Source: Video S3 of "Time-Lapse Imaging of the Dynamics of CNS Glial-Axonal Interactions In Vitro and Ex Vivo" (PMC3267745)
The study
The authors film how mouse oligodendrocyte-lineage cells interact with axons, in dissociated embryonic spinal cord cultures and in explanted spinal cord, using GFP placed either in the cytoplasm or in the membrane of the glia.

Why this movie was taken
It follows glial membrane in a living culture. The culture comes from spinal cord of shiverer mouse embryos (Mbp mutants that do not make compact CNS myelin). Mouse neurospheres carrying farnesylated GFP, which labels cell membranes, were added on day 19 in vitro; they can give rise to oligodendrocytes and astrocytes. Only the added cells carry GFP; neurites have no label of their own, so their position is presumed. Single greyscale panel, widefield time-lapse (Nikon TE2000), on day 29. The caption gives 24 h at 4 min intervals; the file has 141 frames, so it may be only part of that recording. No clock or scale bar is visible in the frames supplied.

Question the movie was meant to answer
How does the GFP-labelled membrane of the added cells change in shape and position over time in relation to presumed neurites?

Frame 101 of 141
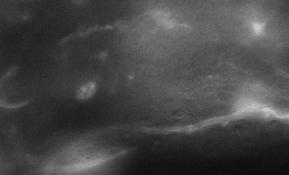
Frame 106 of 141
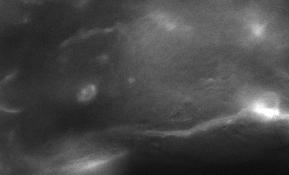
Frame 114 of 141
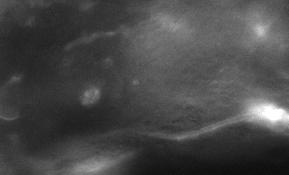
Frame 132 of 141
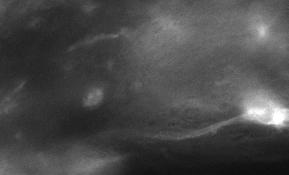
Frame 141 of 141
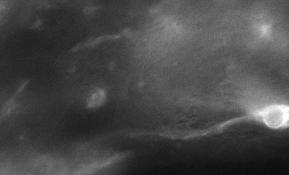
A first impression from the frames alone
The dim rounded interior changes sides of the strand, as if a soma rolled around the bundle. In frames 106-109 a dim, rimmed dome stands above a bright base, on the side facing the tissue. From frame 113 to 129 dense membrane covers the site. In frames 133-141 a dim, almost circular interior lies at nearly the same place along the tract, but now bulges toward the unlabelled side, with the brightest membrane around and above it. Inference: one nucleus-sized, label-poor body may persist throughout, first exposed, then hidden by overlapping membrane, then exposed again after turning around the strand. That would make the collapse and reopening partly a rotation of one cell. Farnesylated GFP labels membranes and should leave a nucleus dim. Alternatives are a new vacuole or bubble, an engulfed unlabelled cell, or a change of depth.

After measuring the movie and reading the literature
Membrane bulges on a strand; rolling not shown
In one movie, a dim rimmed bulge sits beside a nerve-fibre strand, is lost from view for about an hour, and then a dim circle opens nearly on the strand and bulges to the other side, but the movie cannot show whether the two are the same body.

The deciding test cannot be run on this file: there is no nuclear label and no z-stack, so nothing ties the dim body before the gap to the one after it. This is also a single event in a single movie.

What is seen is partly as the first reader wrote. From frame 106 a thin-rimmed dim dome stands above the bright strand. Its centre stays near (271,104) and fades by 111. From frame 129 a dim band appears near (266,112), becomes a lens at 133 and a near circle about 16 px wide by 137, and lasts to the end. The change of side is smaller than described: the early dome is centred 11-15 px above the strand, the late circle nearly on it, with its lower edge bulging into the unlabelled area.

Between them are 18 frames, about 72 minutes, without a measurable dim pocket. That absence is weak evidence. Artificial pockets raised the score in 8 of 8 gap frames, but the same score misses the visible dome in 106-108 and the visible circle in 137-138. A body hidden under bright membrane remains possible.

Bright signal crosses from above to below in frames 109-114, which favours rolling or overlap. Afterwards the tissue side brightens again while the lower side stays bright, and two dim minima coexist in 6 of 6 frames 131-136. That favours two compartments, although the upper minimum is shallow and may be haze. Blurred signal at dome height in 103-104 means that a sudden bubble is not shown either.

Context favours bubbles. Rimmed domes come and go at three earlier times on this tract. One of five other movies, S5, shows a rimmed bubble with a second dim area across the strand. None of the five demonstrates a rolling body; S4 is ambiguous. The source paper prints about frame 107 as Fig 6Aiv, calls it a bubble, and says the bubbles seem to wind around neurites. A later paper from the group describes blebs crossing neurites. I found no description of the final circle.

I put two separate compartments at about 55%, one body hidden and revealed without rotation at 20%, and one rolling body at 12%. Whether the late circle is a nucleus, vacuole, bubble or engulfed cell is untested. What is left as new is small: one late circle of unknown identity, following a bubble already published.

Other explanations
1. One body hidden and revealed by overlying membrane or local change of depth, without rotation: about 20%. For: widefield haze, saturation, blurred dome-height signal before 106, weak gap test. Against: two coexisting minima, if real. Field sharpness is steady and focus-lock was used, but neither excludes local z movement.
2. One soma or nucleus rolling around the strand: about 12%. For: same x, similar apparent size, and bright signal crossing sides at 109-114. Against: no trace of the dim body in 18 gap frames (weak), two minima in 131-136 (shallow), tissue side refilled, late centre nearly on-axis. Not refuted.
3. Whole-bundle twisting: about 5%. For: the authors raise fascicle rotation for S2. Against: strand at x 235 stays within y 112-120 in frames 100-139, though a twist about its own axis might not show.
4. Pure display artefact: below 2%. No duplicate frames; late circle persists over frames 133-141.
5. Remainder, about 6%: unknown. For the late circle, an engulfed unlabelled cell cannot be told from a vacuole or nucleus.

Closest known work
Nearest: PMC3267745 (source; opened). Same movie; reports bubbles that seem to wind around neurites, including the stage of the early dome. Left as new: only the description of the later on-axis circle and its uncertain relation to the dome.
PMC4024314 (same group, astrocyte-like cells; opened in part): farns-GFP cells in shiverer cultures form protrusions, one about 10 um across crossing over a neurite, and blebs that traverse the neurite surface and change shape. Same kind of structure; differs in cell type, and no dim body is followed from side to side in the passages read.
PMC7817837, PMC3283740, PMC10778383 (search entries only, a check, not opened): membrane blebbing in general.
Three searches on soma or nucleus movement around or along axons returned no title describing this.

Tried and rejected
Circle search: failed on obvious cases such as frame 65; only its strand positions are used. Its printout was cut at frame 140; an earlier slower version gave no output. Enclosed-basin detection found only frame 130 and missed the visible late circle, so its negatives carry no weight. Seeded radial tracing scatters widely and covers about half the directions in frame 108. Pocket score: detects inserted dips in 8 of 8 gap frames but misses the visible early dome in 106-108 and the visible late circle in 137-138, so the gap result is reported as weak. Lower-side minima at frames 112-114 looked like the dome emerging below, but a similar one at about (280,121) already exists in 106, 108 and 109, so they were not used. Size was dropped as a test because the scale is uncertain. 'The dome forms within one frame' was withdrawn because blurred signal already reached that height in 103-104.

